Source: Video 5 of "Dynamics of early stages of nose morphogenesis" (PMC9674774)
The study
The author films living chicken embryos by time-lapse microscopy, from the flat blastodisc stage until the nasal pit forms, and follows tissue movements to ask where the territories of the sensory organs come from and what mechanical forces act on them.

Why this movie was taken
It covers the beginning of neurulation and supplies the data for Fig. 4a. For early stages, embryos are removed from the egg, rinsed and filmed ex ovo on a flat Petri dish. No treatment is mentioned. Imaging is in white light with contrast enhancement, without staining or fluorescence, so grey levels do not report any marker. Single panel, dorsal view, listed as 10X, duration 8 h over about 26 frames (no clock printed). Scale bar 500 µm; the wide field makes the listed magnification somewhat uncertain.

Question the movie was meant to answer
How does the anterior tissue change shape during early neurulation, and how is the presumptive eye territory positioned relative to the neural folds?

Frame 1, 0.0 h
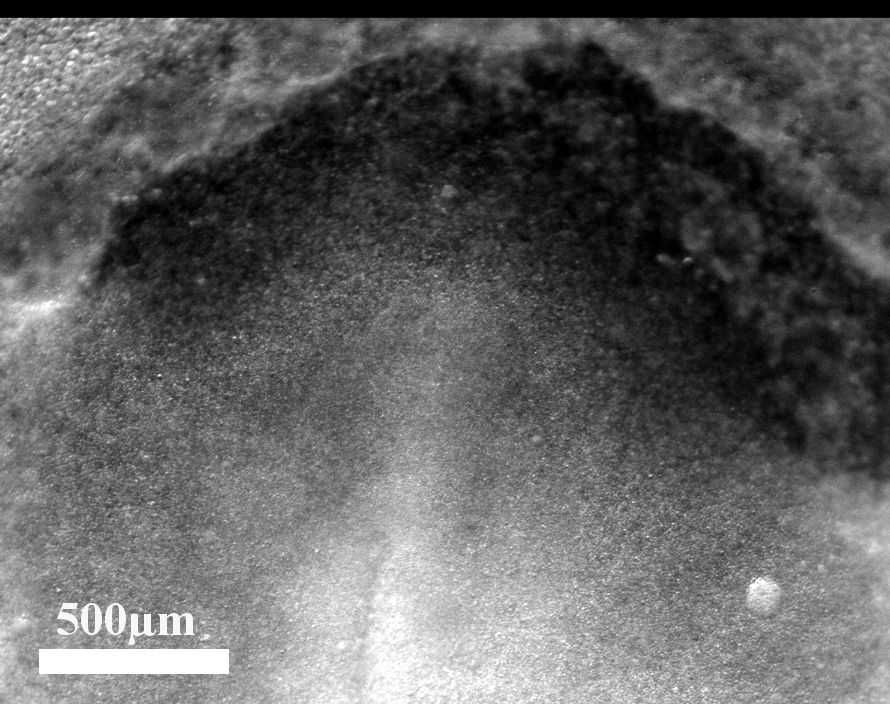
This is the front of a chick embryo at the onset of neurulation, seen from its dorsal side. The epiblast here is a continuous epithelial sheet: its central part becomes neural plate, its rim becomes surface ectoderm, and the border between them supplies neural crest and placodes. In chick generally, the notochord and prechordal tissue extend forward beneath the midline and pattern the overlying plate. Plate cells elongate and wedge at a midline hinge, while convergence and the pushing of lateral ectoderm raise the folds. The eye field starts as a single territory across the anterior plate, so the movie asks how this flat region deforms and where that territory ends up relative to the folds.

For now the plate is almost flat. No paired folds or head fold crest can be made out, only a pale axial band, broader and brighter posteriorly, with a faint furrow there. The band is probably the head process beneath the plate; whether the node or streak lies at its posterior end is unclear. Ahead of it, the dark crescent is probably thin, mesoderm-poor anterior area pellucida (the future proamnion), bordered by yolk-rich area opaca. This suggests roughly HH5–6. Without a marker, the eye territory itself cannot be identified.

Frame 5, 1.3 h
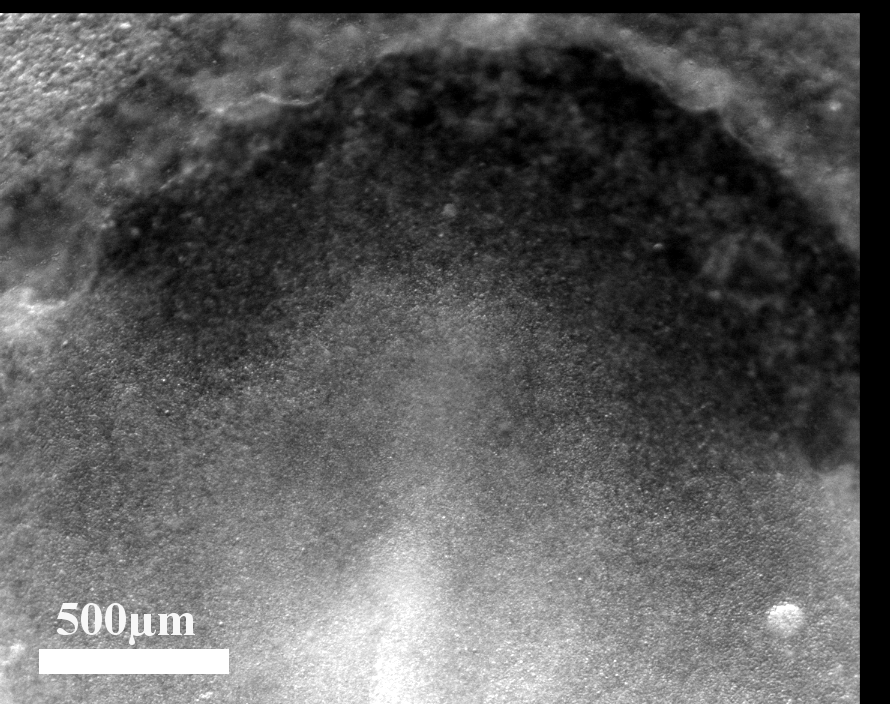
The anterior neural plate is already lengthening along its axis, while the epithelium beside it spreads. Surface texture roughly 500–900 µm behind the plate's front stretches by about 10% along the axis and narrows by only 2–3%; nearer the front it lengthens by about 7% with no clear narrowing. In chick, epiblast cells move collectively toward the head axis from stage 5 (PMC9017232), so this is probably the start of convergent extension, with lengthening leading narrowing.

Lateral to the plate the sheet widens instead, by roughly 10% transversely. A round body there moves about 50 µm away from the midline relative to a small spot ahead of the axis, and the epithelial texture around it moves with it, so it reports tissue movement. The nearby tip of the dark crescent also shifts outward, while the opposite tip barely moves. Area pellucida expansion, or relaxation on the dish, fits this better than neural folding, which in chick draws lateral tissue toward the midline.

Posteriorly, the bright axial tissue and its furrow recede, consistent with regression of the node and streak as the axis extends, though illumination could contribute. No paired folds or head fold crest have appeared, so bending has not visibly begun.

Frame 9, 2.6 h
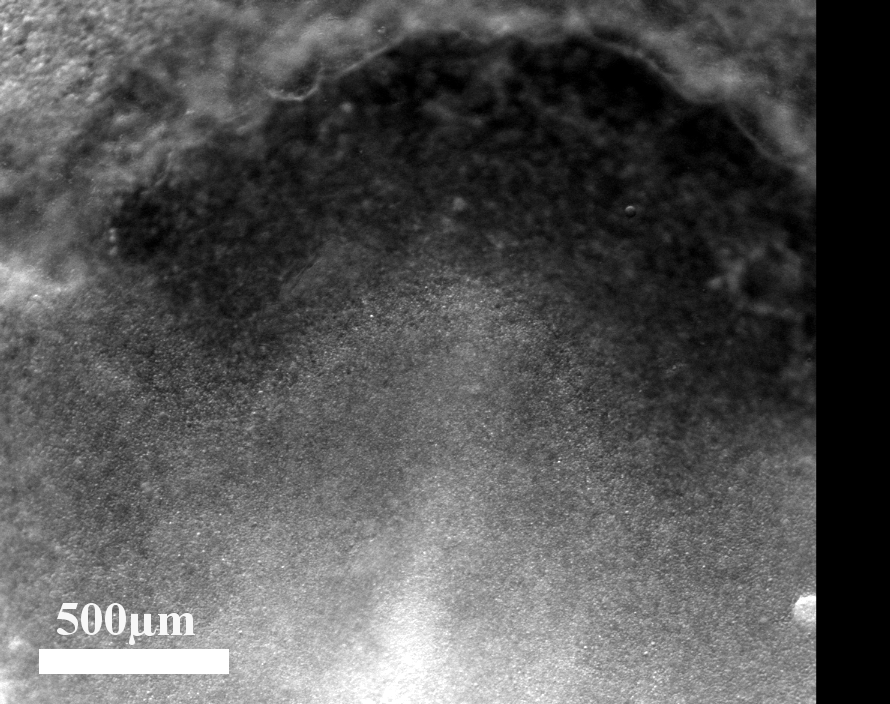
The neural plate is now clearly converging and extending within its plane, although nothing yet shows it bending. Texture 500–900 µm behind the front narrows by about 7% and lengthens by about 15% over the interval, and the narrowing speeds up steadily; near the front the plate lengthens by about 7% and hardly narrows. Tissue on either flank approaches the midline at roughly 20 µm/h. Mediolateral cell intercalation or collective movement of epiblast toward the axis would both fit, and cells are not resolved.

Farther out the sheet still spreads. On one side, tissue within about 750 µm of the midline moves medially or keeps pace with it, while the lateral round body, farther out, moves another 45 µm or so outward. The dark lobe near it also moves outward until the image edge cuts it off. Convergence of the plate and area pellucida expansion therefore coexist, stretching the epithelium between them.

The pale, finely granular domain around the midline now has a clearer arched front against the dark crescent. This may mark where thicker plate, with tissue beneath it, meets the thin proamnion-like sheet; it casts no crest or shadow, so it cannot be called a head fold. Posteriorly, the bright axial tissue retreats further, which still fits node regression.

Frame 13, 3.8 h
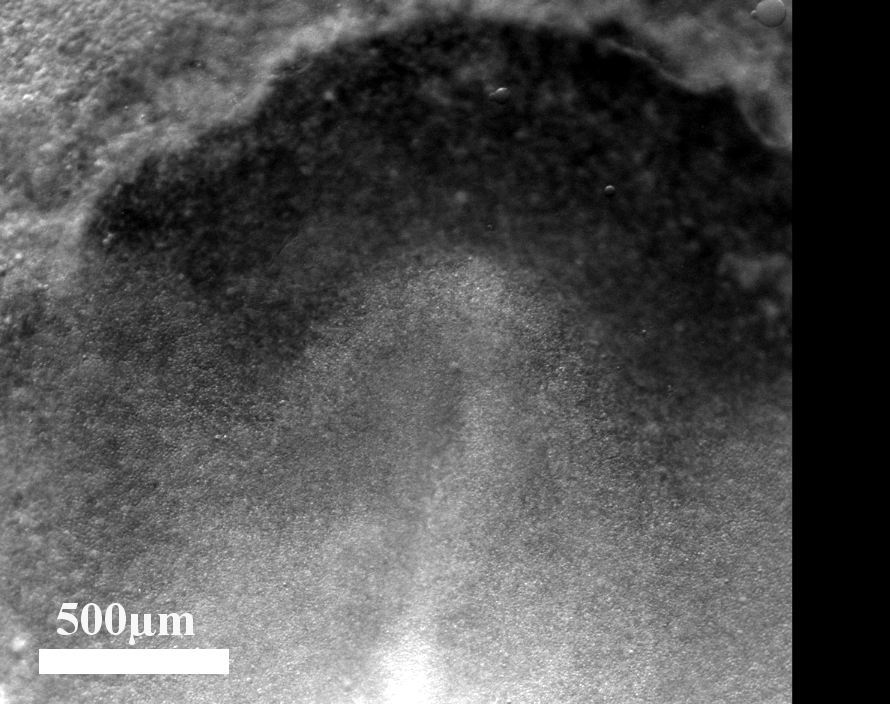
The anterior plate is starting to take on relief along its midline. Over the second half of the interval a shaded groove, flanked by a pale ridge, lengthens behind the arch, reaching to roughly 300 µm from its front. This is probably the nascent neural groove, where midline cells hinge above the axial mesoderm. Oblique lighting may exaggerate it, and no paired folds or head fold crest stand out.

Convergent extension gathers pace. The posterior part of the plate narrows by about 14% and lengthens by about 16%, and narrowing now reaches the front part as well, by about 6%. Both flanks move medially, at roughly 35–45 µm/h relative to the midline, accelerating throughout rather than starting at one moment. The arch becomes tighter and more pointed; its diffuse front gains about 45 µm on the spot ahead, but tissue just behind it gains only about 15 µm, so much of that is the border sharpening.

The zone of medial movement widens to about 900 µm from the midline, while the crescent's opposite tip still extends outward. Posteriorly, the bright axial tissue recedes again, consistent with continued node regression. The eye territory remains unidentifiable.

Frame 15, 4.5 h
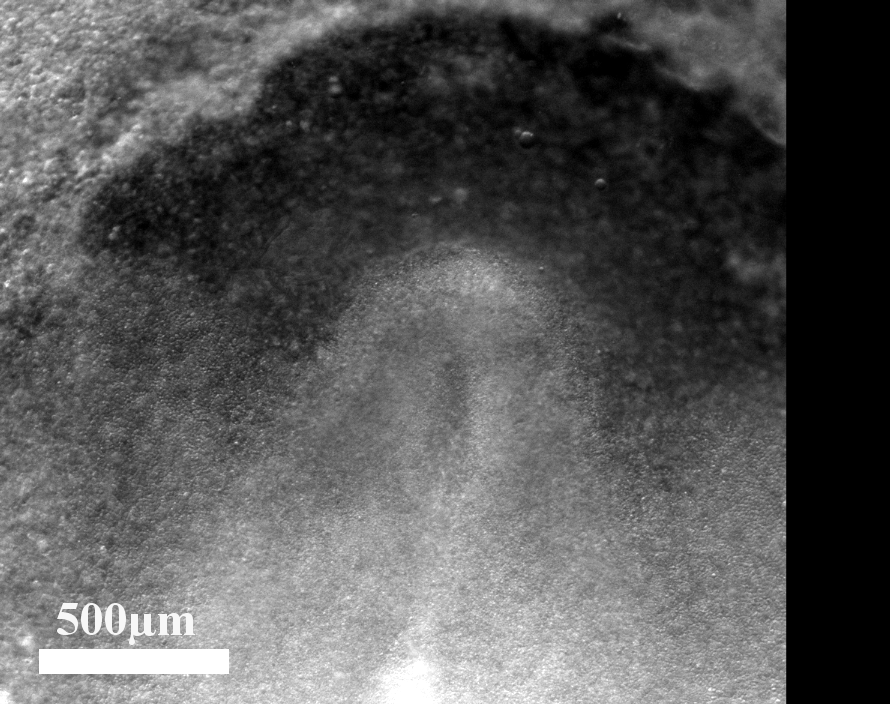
The anterior neural plate is now gaining height. By 4.5 h its front and both flanks are sharper, giving a narrow arch with a pale, rounded rim against the darker sheet ahead, most clearly in the second half. The midline groove also deepens in shading and broadens between paler tissue. Together these suggest midline hinging and the start of head fold or anterior neural fold elevation, though surface shading can't give height or separate the two.

The plate also keeps narrowing, now from both sides: flank tissue moves medially at roughly 55–60 µm/h relative to the midline, and the posterior part of the plate loses about 11% of its width in this short interval while lengthening by about 9%. Near the front it narrows by about 5% and barely lengthens, so narrowing now outpaces extension there; tilting of rising flanks would also make the plate look narrower from above. Fine striations beside one flank may be wrinkles from local compression. The bright axial tissue recedes, as before.

A round body ahead of the plate jumps over 100 µm while neighbouring spots barely move, so it is loose and says nothing about the tissue. The eye field would probably lie within this arch, but its edges are unmarked.

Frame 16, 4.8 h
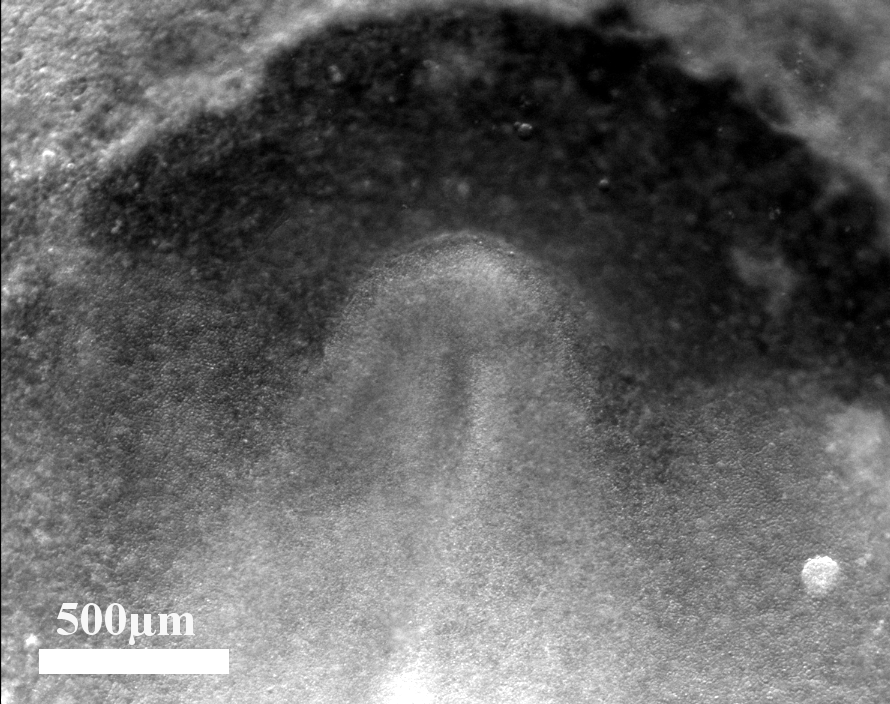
The anterior neural plate is gaining relief and narrowing faster than it is lengthening. A thin, bright lip now lines the arch's front and the flanks stand out more sharply, which favours an early head fold, though contrast enhancement can sharpen edges. In this single 0.3 h step the posterior part of the plate loses about 6% of its width and the front part about 3%, with flank tissue on both sides moving medially, while tissue at the front gains only about 12 µm on the spot ahead. Behind it, the midline groove is crisper and bordered by pale ridges, with a shaded trough along one flank. This fits midline cells wedging as the plate on either side rises, probably while lateral ectoderm and underlying mesoderm add push, neither of which can be resolved.

The lateral tissue and bright round body come into view because the field shifted, not because anything grew or arrived. The body could be the one followed earlier, but continuity is lost. The dark crescent now proves to wrap around both sides of the arch, and the lateral epithelium is continuous, with fine ripples. The eye territory probably lies inside the arch, still unmarked.

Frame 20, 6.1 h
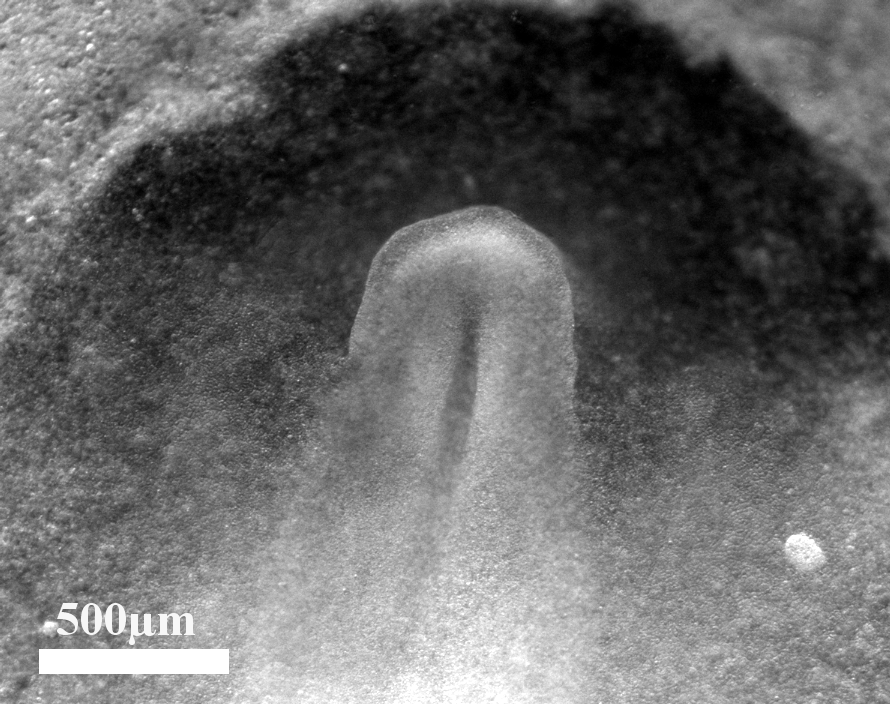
The anterior plate is now lifting and growing forward as a head fold, roughly HH6–7. Its front steadily closes on the spot ahead by about 55 µm, and both flanks become continuous free edges, the fainter one catching up mostly by 5.8 h. A translucent margin surrounds a pale inner arch: probably surface ectoderm folding over the proamnion, with the anterior neural ridge or underlying foregut tissue inside.

Convergence continues on both sides. Flank tissue moves medially by roughly 80–90 µm relative to the midline on each side, and the plate narrows by about 14% near the front and 20% farther back, while lengthening by less than 10%. One free edge also moves inward, but the opposite edge stays nearly in place although its tissue moves medially, so that edge is probably a fold that tissue rolls through. The lateral round body moves medially and forward together with the epithelium around it, so convergence now reaches at least 900 µm from the midline. The lateral sheet is still being widened, because its inner part moves faster than its outer part.

The midline groove sharpens into a dark trench that lengthens posteriorly but stops well short of the front. This fits continued midline hinging, probably anchored above the axial mesoderm, with broad, open folds on either side. The unmarked eye field probably spans the plate near the groove's anterior end, with its future lateral halves carried on these folds.

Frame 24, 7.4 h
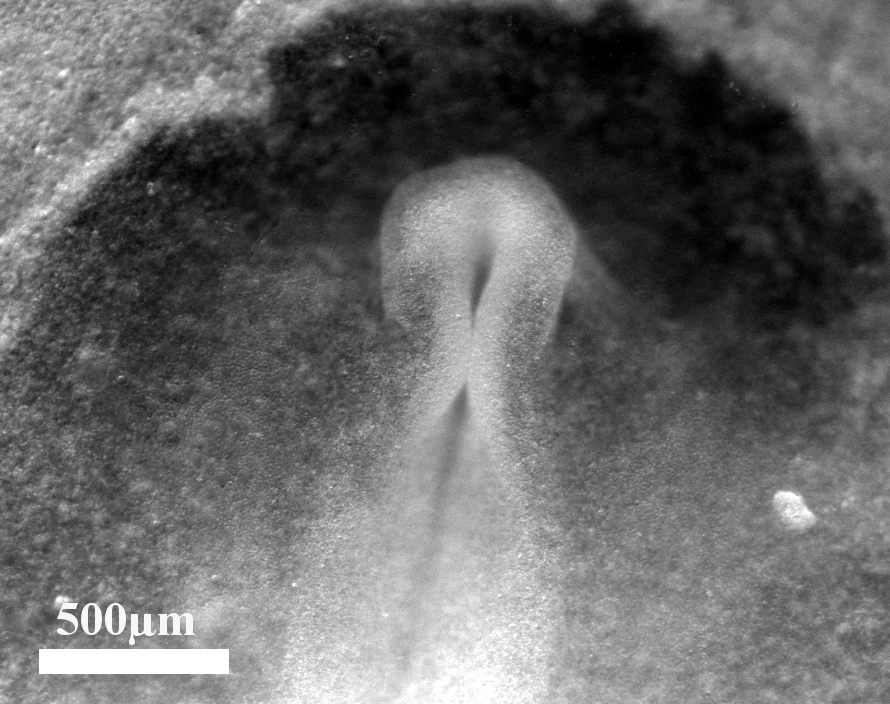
The neural folds now meet at the midline, about 500 µm behind the front, as convergence reaches its fastest pace of the movie so far: the plate narrows by 22–24% in this interval, roughly 20% per hour. The groove keeps a width of about 45 µm until 6.7 h while its shading deepens. The crests then touch at one point by 7.0 h, and by 7.4 h they are apposed over roughly 150 µm, extending both forward and back. In chick, the folds first touch at the future midbrain at about HH8 and close both ways from there (PMC13680966), so this probably marks that level. Apposition is visible, but epithelial fusion can't be judged. Underneath, lateral hinges, apical actomyosin contraction and ectodermal push probably bring the crests together.

Anteriorly, a tapering slit, the presumptive anterior neuropore, remains. Behind the contact, the folds diverge around a still-open plate. The head also advances about 130 µm against the crescent's outer border, covering the spot ahead, and narrows behind its blunt front. The lateral body and the epithelium around it again move forward and slightly medially, so the whole sheet beside the head is carried along.

The earlier inner pale arch now appears continuous with the folds, supporting an anterior neural ridge. The unmarked eye territory probably flanks the anterior slit, ahead of first contact.

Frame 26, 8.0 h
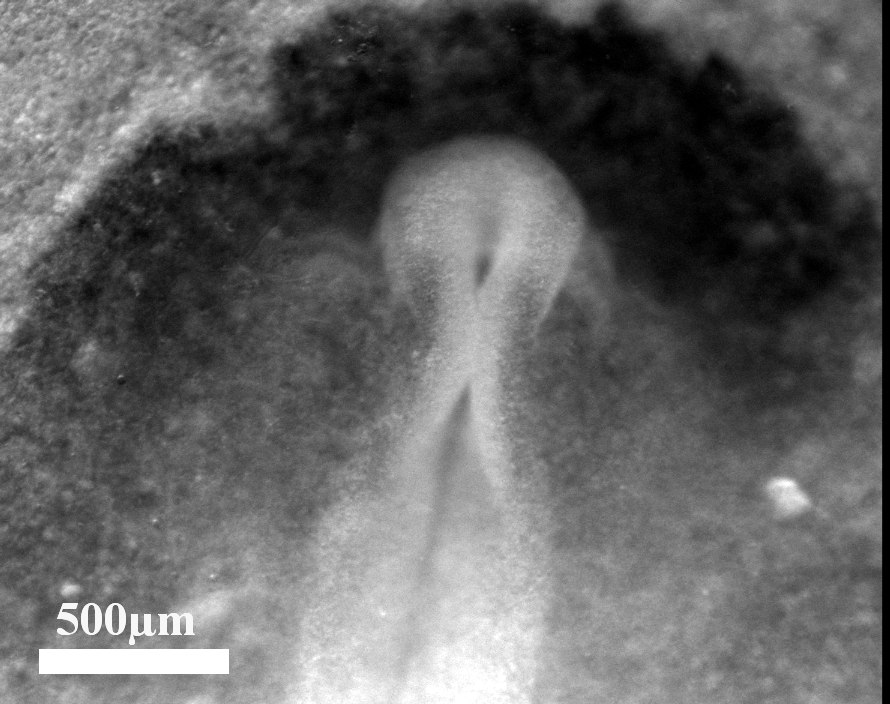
The neural folds keep coming together from the first contact, both toward the head and toward the trunk. The anterior slit's rear end shifts forward by about 95 µm while the tissue around it moves forward by about 50 µm, leaving some 45 µm of new closure. The posterior opening's apex looks fixed, but tissue there also slides forward by roughly 45–50 µm, so closure advances backward through it by about the same amount. Apposition now spans about 250 µm. The joined region itself stretches by only a few per cent, so most of the gain is newly apposed fold; fusion still can't be judged. Behind it, the plate narrows by about 11%, suggesting continued convergence and hinging before closure there.

The head gains another 50 µm or so on the crescent's outer border and becomes rounder and slightly wider in front of its narrow neck. Faint arcs on either side may be underlying mesoderm or foregut edges, though a focus change that blurs the lateral epithelium could contribute. The lateral body still moves forward and slightly medially.

The eye territory probably lies in the broad folds beside and ahead of the shrinking slit, but the widening cannot be called optic vesicle outgrowth.

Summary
The chick anterior neural plate is an epithelial sheet that lengthens, narrows, bends along its midline and rises into folds while the head lifts off the thin tissue ahead. At 0 h the plate is nearly flat (roughly HH5–6). Lengthening comes first: by 1.3 h its posterior part is about 10% longer and only 2–3% narrower. Narrowing then accelerates, from about 5% per hour near 2 h to about 20% per hour near 6.5–7 h, consistent with the collective movement of chick epiblast toward the head axis (PMC9017232); later values also include tilting of the rising folds. Lateral epithelium widens throughout, and bright axial tissue recedes posteriorly until about 4.5 h, consistent with node regression. A groove appears by 3.8 h, a raised-looking arch by 4.5 h, and a free-edged head fold with a deep, open groove by 6.1 h. The folds touch by 7.0 h about 500 µm behind the front and are apposed over about 250 µm by 8.0 h, with an open slit in the head and open plate behind (about HH8). Actomyosin wedging, lateral hinges and ectodermal push probably drive this; neither cells nor forces were resolved.

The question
The movie answers this partly. The shape change is clear: a broad, flat plate (0, 2.6 h) narrows to an arch (4.5 h), lifts as a head fold (6.1 h), then becomes a rounded head with a narrow neck and apposed folds (8.0 h). Plate lengthening and narrowing precede most of the head's forward advance.

The eye territory is never marked. The eye field is a single domain spanning the anterior plate before it divides (PMC7531155), so it should lie near the groove's front end at 6.1 h and in the broad folds beside and ahead of the slit at 8.0 h. A companion movie of another embryo agrees: the front of the closed tube later bulges sideways there, where the author labels the eye capsule. The author's legend says that the eye sector's edge coincides with a kink in the neural fold marking its anterior limit. Bends are visible, a notch on the flank from about 5 h and the head–neck bend from 7.0 h, but no label shows which is meant, and nothing in the frames tests it. No optic vesicle is identifiable.

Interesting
1. Closure spreads both ways from the first contact. Between 7.4 and 8.0 h the posterior apex looks fixed, but tissue slides forward past it by about 45–50 µm, matching the roughly 45 µm of tissue-relative closure at the anterior slit. Confidence is moderate, because the interval is short and focus softens. Live imaging in chick also shows closure in both directions from the midbrain (PMC13680966). Membrane-labelled imaging and sections would separate fusion from contact.

2. Medial movement spreads outward through the lateral sheet. Tissue about 790 µm from the midline drifts outward until about 1.3 h and moves medially from about 2 h, while tissue beyond about 900 µm is still drifting outward at 2.6 h. The lateral epithelium is stretched transversely all the while, which fits either a pull from the converging plate or active widening of ectoderm. Confidence in the motion is fairly high, because it rests on surface texture on both sides as well as the round body; the cause is open. Laser cuts lateral to the plate would separate pull from push.

3. The folds meet at a narrow neck while the head in front stays broad, around 500 µm wide. Regional differences in hinging or convergence could keep the presumptive eye-bearing folds apart longer; the front part of the plate begins to narrow later than the part behind it. The shape is certain, the cause speculative. Mapping cell shape and phosphorylated myosin, with Rax or Pax6 staining and local ROCK inhibition, would test it.

